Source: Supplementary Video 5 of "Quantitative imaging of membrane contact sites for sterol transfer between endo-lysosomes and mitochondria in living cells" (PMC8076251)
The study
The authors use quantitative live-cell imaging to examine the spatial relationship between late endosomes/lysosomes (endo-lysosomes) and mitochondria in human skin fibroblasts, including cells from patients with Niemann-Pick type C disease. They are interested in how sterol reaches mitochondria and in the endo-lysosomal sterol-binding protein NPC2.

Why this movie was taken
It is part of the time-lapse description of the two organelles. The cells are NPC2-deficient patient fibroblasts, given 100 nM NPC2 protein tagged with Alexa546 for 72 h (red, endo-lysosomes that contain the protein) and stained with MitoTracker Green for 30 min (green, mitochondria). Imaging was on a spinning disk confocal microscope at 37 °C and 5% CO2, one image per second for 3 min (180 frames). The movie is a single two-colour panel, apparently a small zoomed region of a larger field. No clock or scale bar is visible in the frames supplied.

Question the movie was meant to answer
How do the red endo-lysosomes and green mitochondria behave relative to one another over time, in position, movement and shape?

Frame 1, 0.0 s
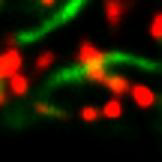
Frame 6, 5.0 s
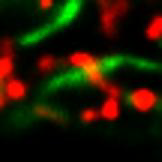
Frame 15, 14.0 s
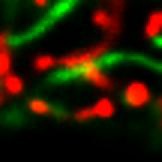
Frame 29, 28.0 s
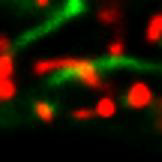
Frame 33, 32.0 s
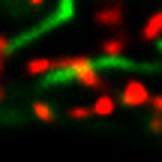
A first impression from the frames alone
NPC2 cargo appears to pass from the mitochondrion-associated endo-lysosome into an initially dim neighbour, which stays bright after they part. Seen: the left-hand endo-lysosome is small and dim at 0-5 s. It brightens as an NPC2-containing arm from the crossing reaches it (10-14 s). It is still bright and compact when separated at 40 s, and forms a bright rod after rejoining and parting again (46-66 s). Over the movie the body at the crossing loses signal and becomes a faint overlap. Established: NPC2 is a soluble luminal protein, so a lasting gain in the receiver and loss in the donor is what luminal continuity predicts, whereas docking alone would leave both unchanged. Inference: some of these links may be real tubules or kiss-and-run events that redistribute NPC2 next to a mitochondrion, which could be how the added protein spreads through the rescued compartment. The notes treated fusion and docking as indistinguishable and did not use this intensity record. A focus change, or a bright organelle sliding over the dim one, could mimic it.

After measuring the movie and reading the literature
A dim lysosome brightens after joining a neighbour
In one pair of endo-lysosomes in one movie of a rescued Niemann-Pick type C2 cell, a dim body is brighter after it joins and parts from a bright neighbour lying across a mitochondrion, which suggests that NPC2-containing material changed sides, though whether the two interiors joined was not tested.

Whether the interiors of two endo-lysosomes joined here cannot be tested: the movie has one optical plane, clipped display values and no membrane marker. What can be checked is whether a dim body became brighter and whether its neighbour lost signal. This rests on one pair in one movie, through two cycles of joining and parting.

The brightening is real. An arm from the body lying across the mitochondrion reaches the left body at frames 8-10, and the left body's signal takes its largest step then. Part of that step may be light from the arm. The clean measure is at frames 40-43, when a dark gap separates them and the left body is still about 1.6 times brighter than at the start. Focus could give a gain of this size: separately tracked vesicles in the paper's movies rise at least 1.5-fold in 12 of 57 windows, though only one window came from this movie. The width of the body does not settle focus, because a fading vesicle did not broaden either. A faint bridge was also present for about five frames before any gain.

The second cycle is the better evidence. After the bodies rejoin and part, the left body has gained about 51k units and twice the area, while the donor has lost about 51k; their sum goes from 156k to 158k. A focus change in one body would not do that. The first cycle gives no such balance. By frames 88-89 the left body has fallen back to 49k-54k without a matching recovery in the donor, so conservation holds for one interval only.

Material therefore appears to have changed sides at least once. It could be a luminal exchange through fusion or a tubule (about 0.5), or a fragment that broke off and docked without fusing (about 0.3). Docking would give the same balance, and live imaging elsewhere finds that most lysosome tethers part without fusing. Focus is about 0.15.

No other opened movie gave a measurable repeat (0 of 5); Video 9 looks similar, and its legend already suggests fusion. The paper describes this movie as gliding and splitting, and Fig. 7 carries no intensity record. Content exchange by kissing between late endocytic organelles is already established. What remains is a plausible single example with NPC2 as the cargo. The mitochondrion's role is untested.

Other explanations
1. A donor fragment or arm breaks off and docks beside the receiver without joining of the lumens (about 0.3). For: blobs move along the line at frames 10-11; the second-cycle balance would be the same; the frame 64-75 rod is long enough to be two touching bodies; the receiver is back near its earlier value at frames 88-89; PMC9437119 finds most inter-lysosomal tethers part without fusing. Against: at frames 40-43 the brighter receiver is one compact body.
2. Focus or axial movement (about 0.15 overall; a fair rival for the first gain, weak for the second). For: 12 of 57 windows rise by at least 1.5x; the lower-left body jumps from 216 to 514 (hundreds of units) in one second with no loss in its neighbour. Against: timing at arm arrival, doubled area and matching donor loss in the second cycle. Width does not decide it: the receiver's is unchanged (3.7-3.9 px), but a fading vesicle did not broaden either.
3. Other, including overlap in projection and display effects (about 0.05). One continuous tubular endo-lysosome throughout is a variant of the best explanation.

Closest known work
Nearest that I opened: PMC8186482. It states that late endocytic organelles can exchange some content by kiss-and-run through small pores, re-seal and untether. Same principle; it uses HeLa cells, EM and dextran delivery, not single-pair NPC2 imaging. What is left as new is one unproven example with NPC2 as cargo.
PMC9437119 (opened): live inter-lysosomal tethers mostly part without fusion, and mitochondrial Fis1/Mid51 drives untethering. Similar geometry, and it counts against fusion as the default reading.
PMC5026700 (not opened; abstract): transient (kissing) or complete fusion between late endosomes and lysosomes as an established route.
PMC10644255 (opened): same group, sterol kinetics; the passages read do not report NPC2 passing between vesicles.
PMC8076251 (opened): the source.

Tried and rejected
Local-maximum spot control: 0 isolated windows, discarded. Object-based control: 57 partly overlapping windows pooled from 6 movies, of which only 1 is from this movie (ratio 1.02); 12 rose by at least 1.5x, 3 fell to 0.67x or less. Starting windows were chosen to be mostly unclipped, which may favour rises, so the rate is uncertain; it also means the local rate in this movie is unknown. Width as a focus test failed its own check on a fading vesicle. The lower-left body as a second transfer: brightens at frame 15 with no neighbour loss and no bright link until frame 18, not counted. Fixed-region sums in the first cycle rise from about 2,000 to 2,700 (hundreds of units) at frames 8-11, probably because clipping eases as the donor spreads, and were not used for conservation.

